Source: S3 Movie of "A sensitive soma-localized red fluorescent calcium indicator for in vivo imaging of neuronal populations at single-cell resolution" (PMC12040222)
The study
The authors re-engineer a red calcium sensor, FRCaMP, by inverting its topology (FRCaMPi) and adding a ribosomal protein tag (RPL10) meant to hold it in the neuron's cell body (SomaFRCaMPi). They compare these with the existing sensor jRGECO1a in cultured cells, zebrafish and mice.

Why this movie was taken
It compares four sensors in the optic tectum of live zebrafish larvae (about 5-6 days old, embedded in agarose) shown looming stimuli: expanding black dots on a blue background, 3 s each, about 60 s apart. Sensors are expressed pan-neuronally; red fluorescence rises with calcium. Panels: jRGECO1a (top left), SomajRGECO1a, the same sensor with the RPL10 tag (top right), FRCaMPi (bottom left), SomaFRCaMPi (bottom right). F1 and F3 are fish generations. Laser power is 0.076 mW/mm2, except 0.74 for SomajRGECO1a, so raw brightness is not directly comparable. Single-plane confocal, about 3 Hz, played at 10x speed. Scale bar 100 µm. Stimulus times are not marked in the frames supplied.

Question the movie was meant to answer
How does each sensor's fluorescence in the tectum behave over time during looming stimulation, and where is the signal located?

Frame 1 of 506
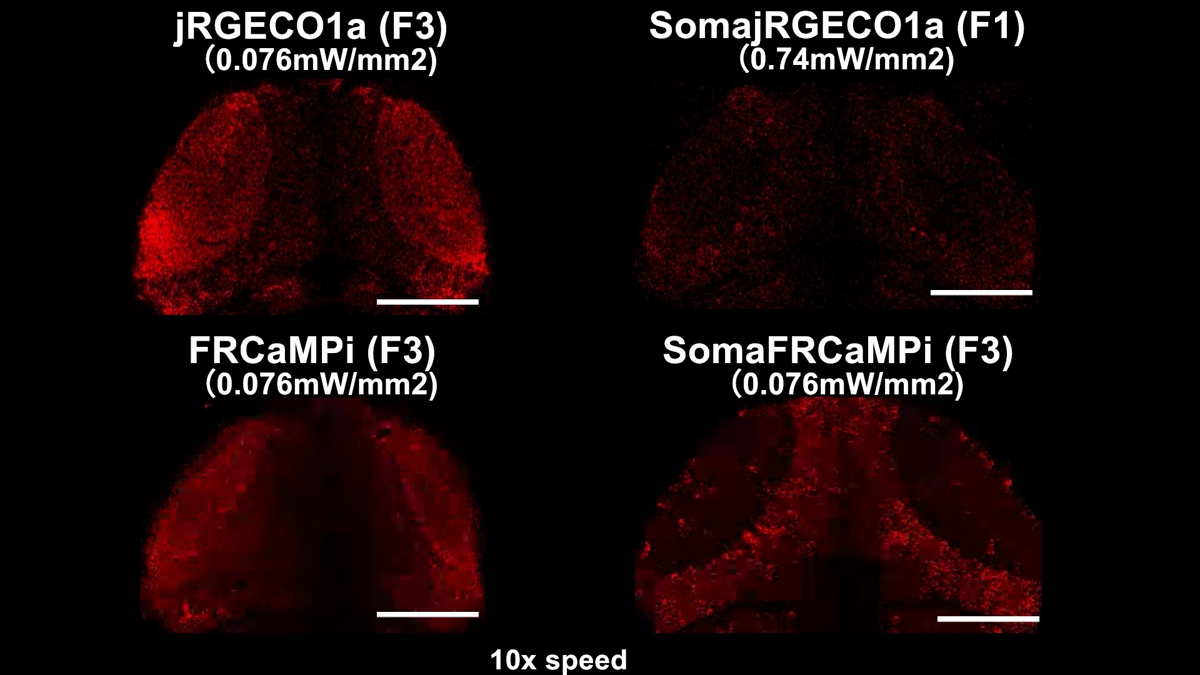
The optic tectum is the larval fish's main visual centre. Retinal axons from the opposite eye synapse onto tectal dendrites in the lateral neuropil, while most tectal neurons keep their cell bodies in a periventricular layer along its medial and posterior border. In other zebrafish work, looming dots drive retinal inputs and tectal neurons, and this activity can trigger escape. Firing and synaptic input let calcium in, and each sensor's calmodulin turns that rise into brighter fluorescence. The experiment asks whether this signal can be read from individual cell bodies when RPL10, probably by joining ribosomes, holds the sensor there.

At the start, untagged jRGECO1a fills the neuropil of both lobes, so axons and dendrites dominate its signal. One lobe is brighter at its posterolateral edge, from ongoing activity or uneven expression; one frame cannot tell. FRCaMPi is also diffuse across the neuropil, with few distinct cells. SomaFRCaMPi reverses this pattern: the neuropil is dark, and discrete neurons stand out in the periventricular band, with a few scattered in and around the neuropil. SomajRGECO1a neurons are faint and sparse despite roughly tenfold more light, suggesting low expression or low resting brightness. This is only a baseline, as no response can be judged yet.

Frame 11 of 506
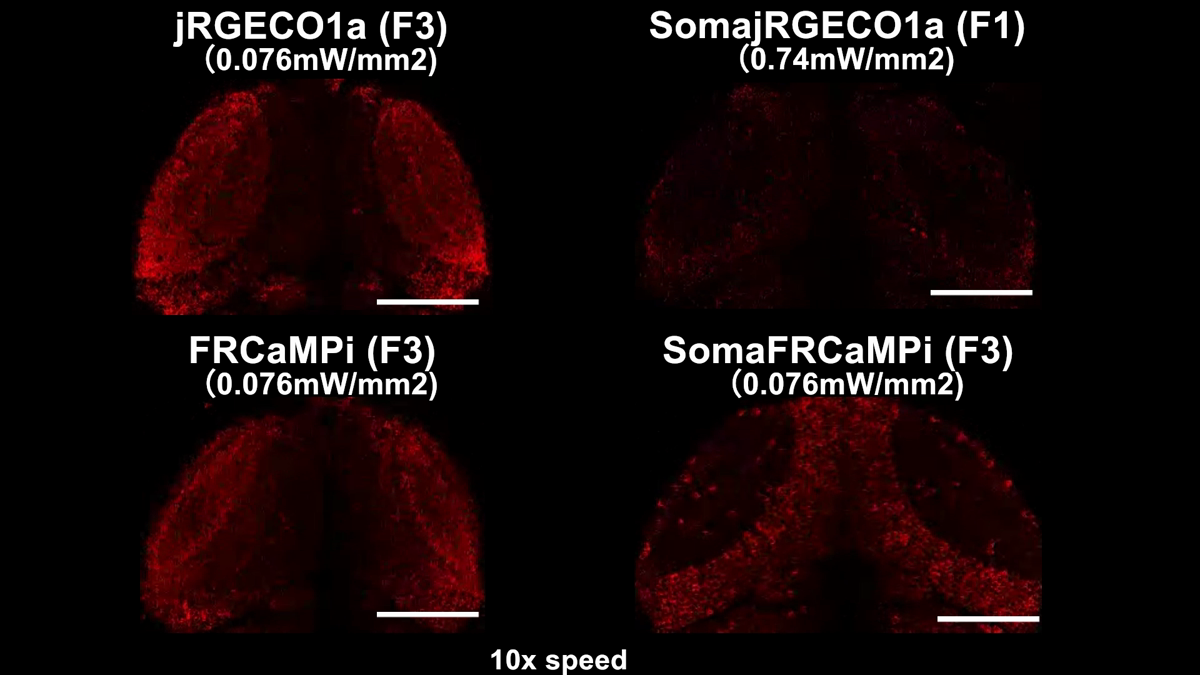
All four tecta are probably settling from activity already under way at the start. In the jRGECO1a fish one lobe's posterolateral neuropil loses about a third of its brightness in 3 s, far more than the rest of that tectum, so local calcium leaving axons and dendrites explains it better than uneven expression. Calcium comes off the sensor's calmodulin as it is pumped out, and fluorescence falls.

The other fish decline too. FRCaMPi neuropil dims most in one lobe, SomaFRCaMPi cells dim most at the posterior midline and hardly in the arms, and faint SomajRGECO1a somata lose about a tenth. The uneven patterns argue against bleaching alone. Because four separately recorded fish do this together, the imaging light switching on may have excited them, but this is a guess; without stimulus times an earlier visual response is also possible.

SomaFRCaMPi cells and FRCaMPi synaptic stripes look sharper mostly because video compression clears, not because neurons are recruited. SomaFRCaMPi neuropil dims further beside the somata, in keeping with soma retention.

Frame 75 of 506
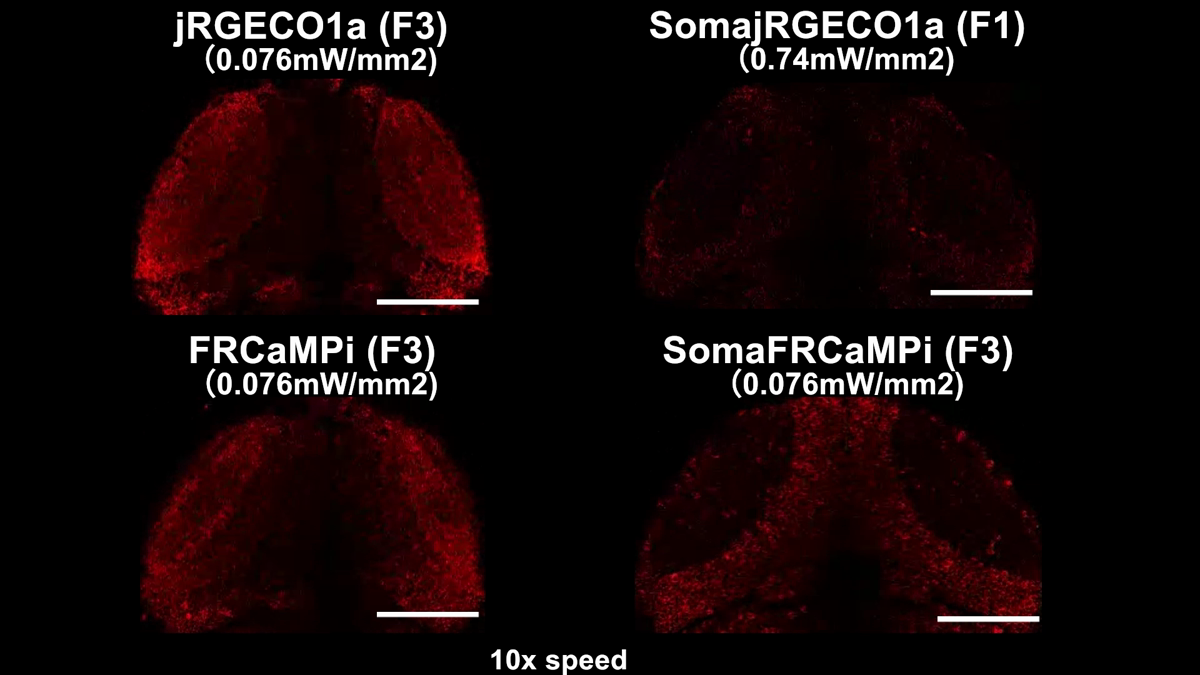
The tecta are spontaneously active over these 21 s, each fish in its own place and at its own time, so no shared looming response is seen. In the FRCaMPi fish one posterolateral neuropil site brightens within a frame or two about 1.5 s in and again about 16 s in, fading by half over roughly 2 s each time. The abrupt rise and slower fall at a repeated site fit a group of retinal axons and tectal dendrites loading with calcium and then clearing it. The tectal outlines do not move, so a tilting fish is unlikely; the changing sharpness of the synaptic stripes is mostly local activity plus compression.

The jRGECO1a neuropil is active too. The anterior part of one lobe brightens by about half for some 2.5 s, about 8 s in, and the posterolateral part of that lobe flashes as strongly near 19 s, with its signal halved in about 1 s.

SomaFRCaMPi cells in one posterolateral arm brighten by about a tenth near 4 s and then dim, so some somata also fire. SomajRGECO1a shows a dark neuropil bordered by dotted cells, suggesting that RPL10 favours somata for this sensor too, but no transient.

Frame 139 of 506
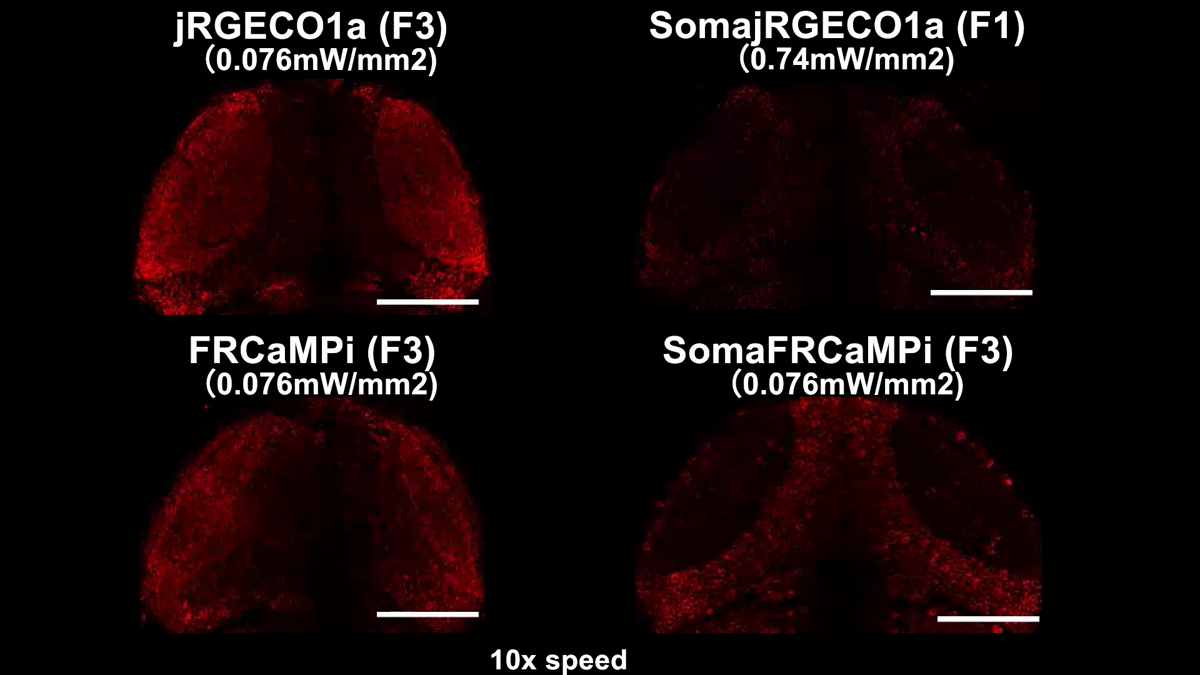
Groups of tectal cells fire in one lobe of the SomaFRCaMPi fish, the clearest event of these 21 s. About 9 s in, somata along one side of the posterior midline and its adjoining arm brighten within a frame or two, while the opposite side stays quiet; they fade over several seconds. The neuropil of the same lobe nearly doubles at the same moment, together with its scattered cells. Some sensor probably remains in dendrites, or light from nearby somata blurs into this layer, so soma retention looks strong but not complete.

In the jRGECO1a fish the anterior neuropil of both lobes flashes together about 5 s in, by nearly a third, and halves in about 1 s; its lateral neuropil brightens on both sides at the end. Each lobe receives the opposite eye, so paired flashes suggest a shared cause such as an eye movement, a struggle or coordinated spontaneous firing, none of which is recorded here.

FRCaMPi shows a weaker transient at its active posterolateral site. Its stripes vary in clarity but the tissue does not move. SomajRGECO1a stays faint without a clear transient. Different fish act at different times, so a loom is unlikely to be driving these events.

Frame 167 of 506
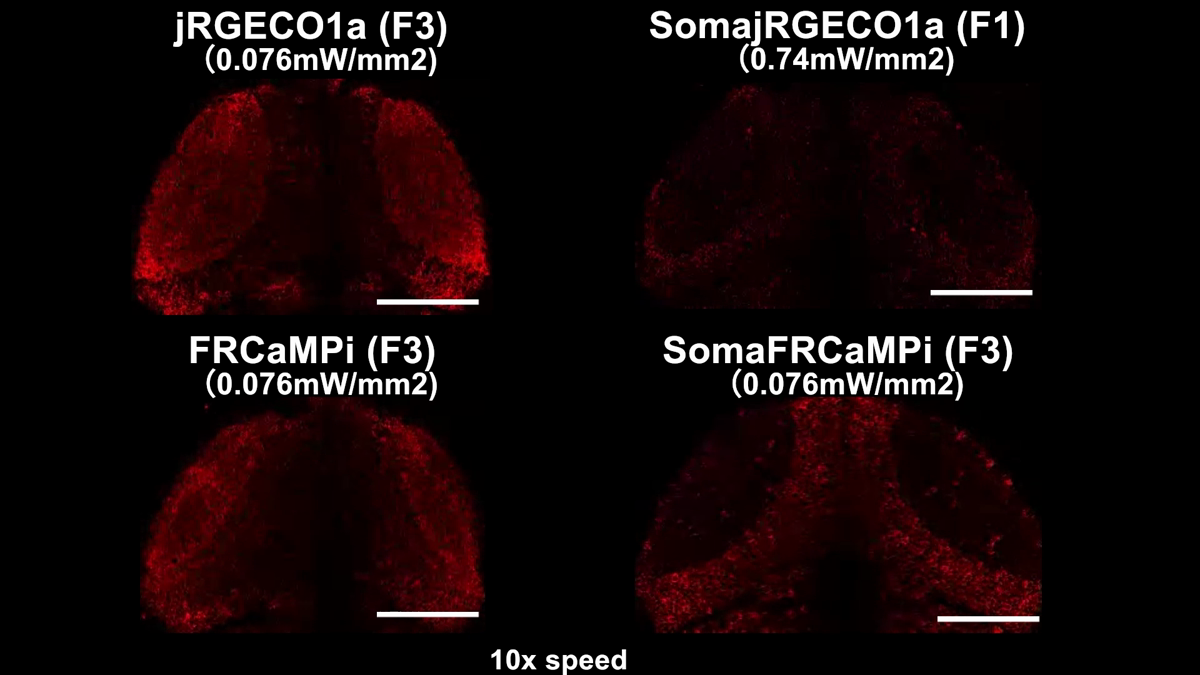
One FRCaMPi lobe fires a clear local calcium transient. Its posterolateral neuropil brightens by about a third within a frame or two, roughly 2 s in, and halves over about 2.3 s. The tissue does not shift, and the patch matches the site that was active twice in the first 20 s, so the same group of retinal axons and tectal dendrites is probably firing again. Spontaneous assemblies of neighbouring tectal neurons are known in zebrafish larvae and survive removal of the eyes [PMC6021757], so a visual trigger is not needed, though one is not excluded.

The jRGECO1a flash in the lateral neuropil of both lobes ends within about 1 s, and only modest fluctuations follow. In the SomaFRCaMPi fish, cells in one posterolateral arm brighten slightly near the start, and cells of the other arm about 5 s in, each fading over several seconds. Somatic activity is therefore present but weak, and scattered cells reappearing in the neuropil may partly reflect compression.

SomajRGECO1a shows clearer periventricular somata without a transient.

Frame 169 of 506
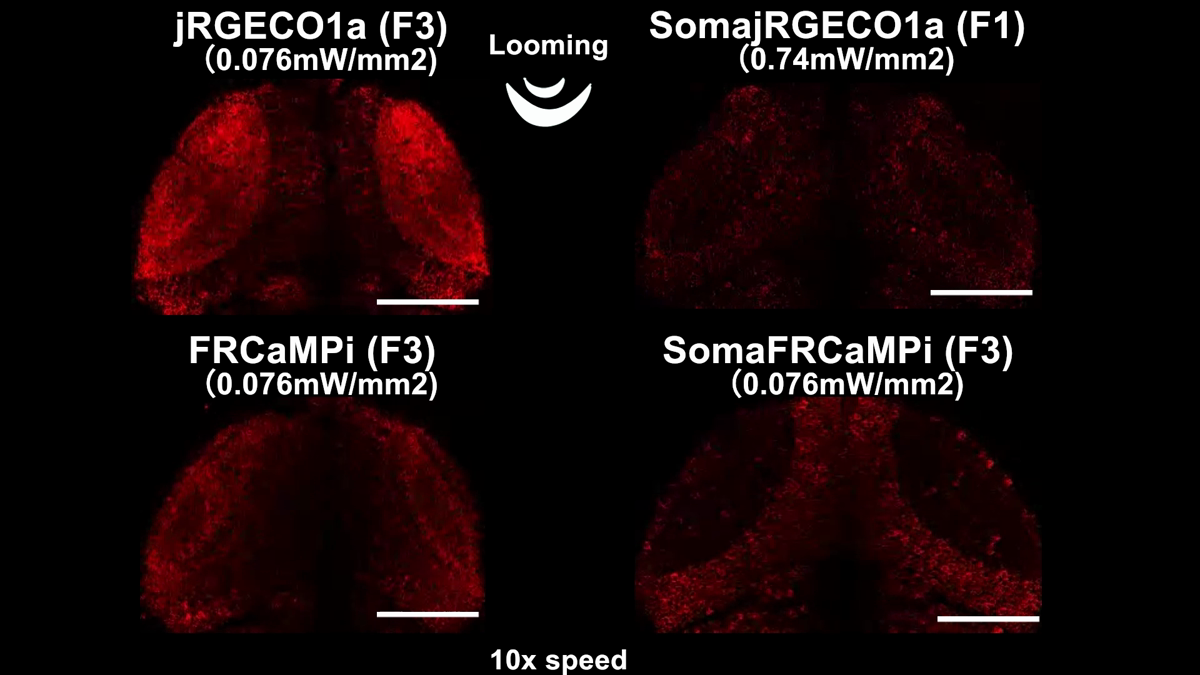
The looming stimulus begins now, and in the jRGECO1a fish retinal axons and tectal dendrites load with calcium almost at once. Within one frame, about 0.3 s, the anterior neuropil roughly doubles in both lobes and a fainter layer lights up posterolaterally. The outlines stay put and the posterior tissue barely changes, so synaptic activity fits better than movement. Blue light can itself brighten jRGECO1a, but an expanding dark dot should reduce it. In zebrafish the anterior tectum represents the central visual field and is biased toward large objects [PMC7550190], so the dot probably reaches both eyes from ahead.

SomajRGECO1a responds in the same frame. Its periventricular cells brighten by about a third to two fifths, and the dim neuropil rises by almost as much light again, nearly doubling. The sensor is therefore working, but its response is not confined to somata: some probably remains in neurites, or light blurs in from other depths.

FRCaMPi and SomaFRCaMPi show no rise yet; one frame is too early to call them unresponsive. If the marker applies to all panels, the earlier FRCaMPi patch preceded this loom and was more likely spontaneous activity.

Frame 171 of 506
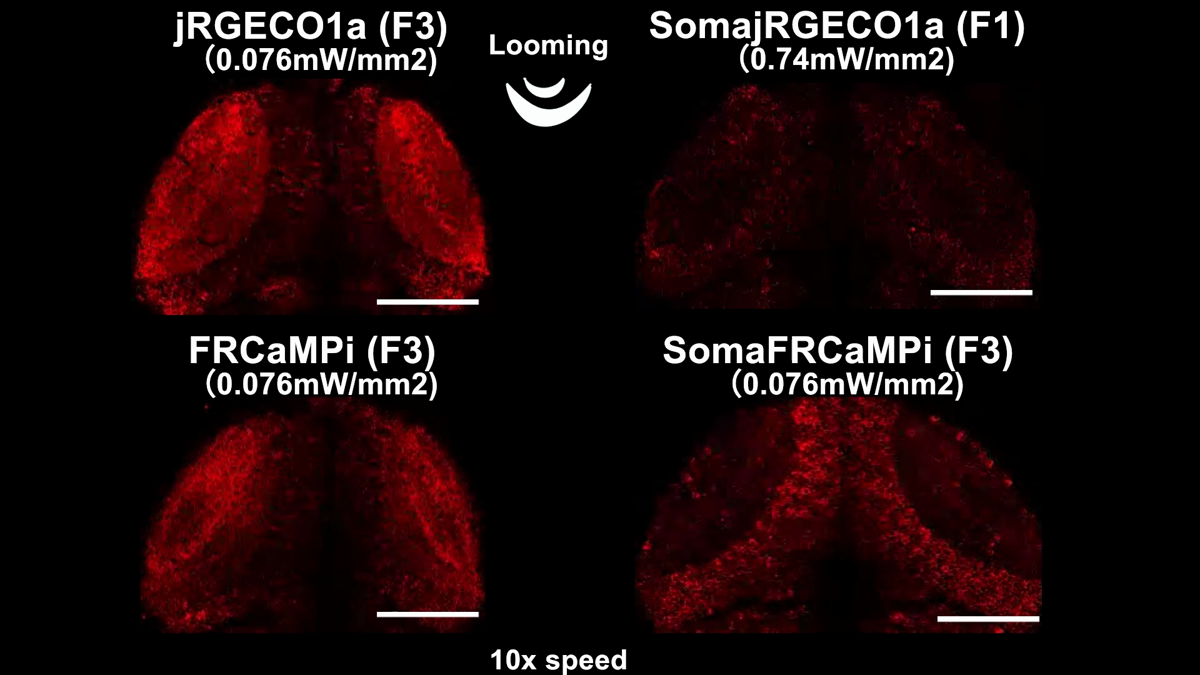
The looming response now reaches the tectal cell bodies. In the SomaFRCaMPi fish, periventricular neurons flanking the midline brighten by more than a quarter within about 0.3 s and by 60% a frame later, while those farther posterolateral change less. Retinal input is probably driving these neurons to fire, letting calcium into their somata. The neuropil between them also lightens, by up to about 70% of its low resting level, so RPL10 does not silence this layer completely; residual sensor in dendrites or light from nearby somata could explain it. The band's outline stays put, which argues against movement.

FRCaMPi reports the synaptic side: both neuropils brighten in two steps, most strongly toward the front. The bilateral, anterior pattern matches jRGECO1a and fits visual drive. The jRGECO1a neuropil peaks and then eases slightly, still bright. Its one-frame lead is not evidence of faster kinetics, because these are different fish sampled at about 3 Hz.

SomajRGECO1a holds its rise in the periventricular cells while its neuropil begins to ease, so the response at onset was real rather than a flicker.

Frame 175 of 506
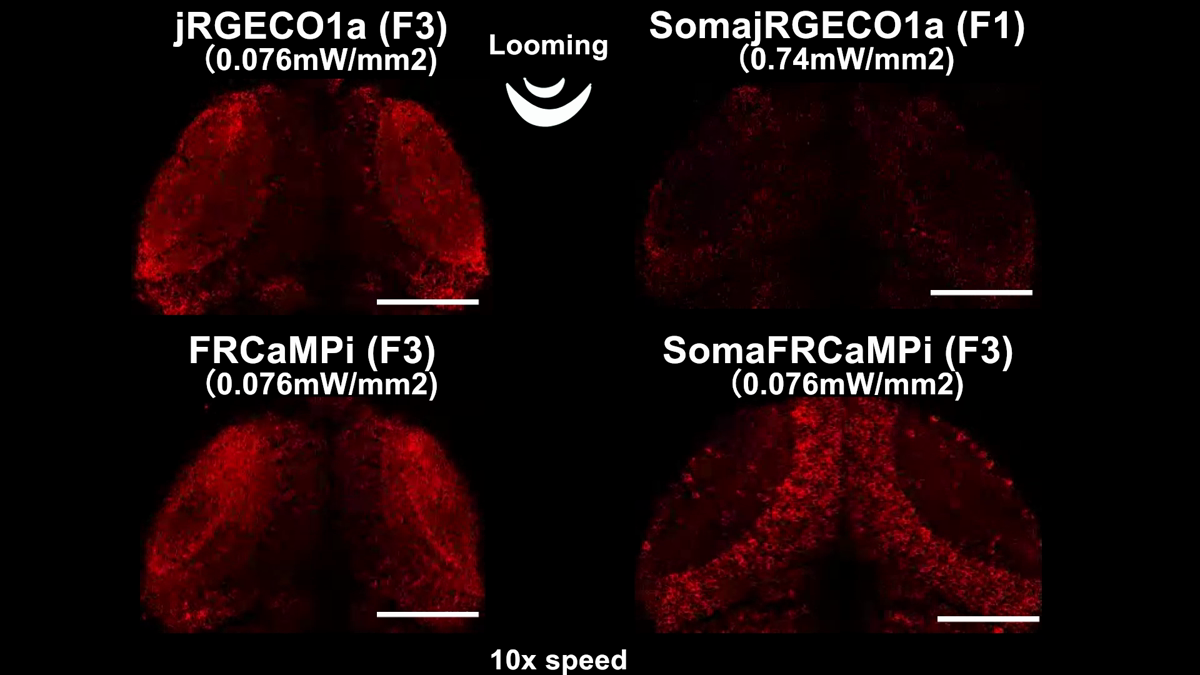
The looming response is splitting in time: the jRGECO1a synaptic signal is already falling while the tectal cell bodies in the SomaFRCaMPi fish stay loaded with calcium. Over about 1.3 s, with the stimulus still marked, the jRGECO1a neuropil loses more than half of its rise in both lobes, leaving its anterior patch and posterolateral edge brightest. Retinal input is probably adapting, or tectal inhibition is curbing it, while pumps clear calcium from thin axons and dendrites.

The SomaFRCaMPi periventricular band instead keeps brightening and fills in toward its posterolateral arms, so more neurons have joined those near the midline. The neuropil stays well below the somata but has itself doubled. FRCaMPi neuropil is still bright, strongest anteriorly. Since this neuropil signal persists too, the difference is not simply soma versus neurite. Slower calcium release by the FRCaMP-based sensors or longer activity in those fish could explain it.

SomajRGECO1a supports that view: its neuropil signal falls by half within about 1.3 s, and its somata have begun to dim while SomaFRCaMPi somata are near their peak. The faster fall therefore appears in both jRGECO1a-based fish.

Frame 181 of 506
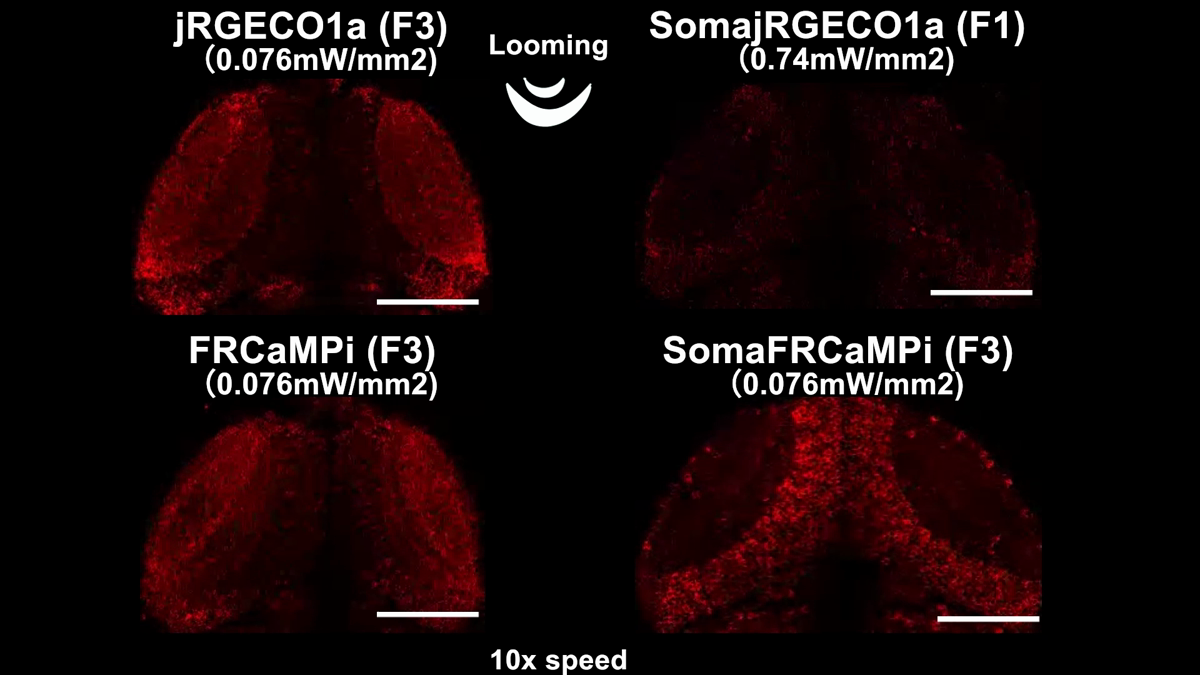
The synaptic response to the loom is now subsiding in the FRCaMPi fish too, while SomaFRCaMPi cell bodies stay loaded with calcium. Over about 2 s the bright anterior FRCaMPi neuropil loses more than half of its rise in both lobes. The loss is bilateral and strongest where the response was strongest, and the outlines hold, so calcium is probably leaving retinal axons and tectal dendrites. The jRGECO1a neuropil dims only a little further, as most of its decay is over; its posterolateral edges remain bright.

SomaFRCaMPi neurons still hold most of their rise along the midline and periventricular arms. Compartment probably matters: the dim periventricular signal in the FRCaMPi fish stays near its peak while that fish's own neuropil fades, so cell bodies may clear calcium more slowly than thin neurites. Sensor or fish matters too, because SomajRGECO1a cell bodies have lost most of their rise in the same period. The RPL10 tag, continued firing or differences between fish could also contribute.

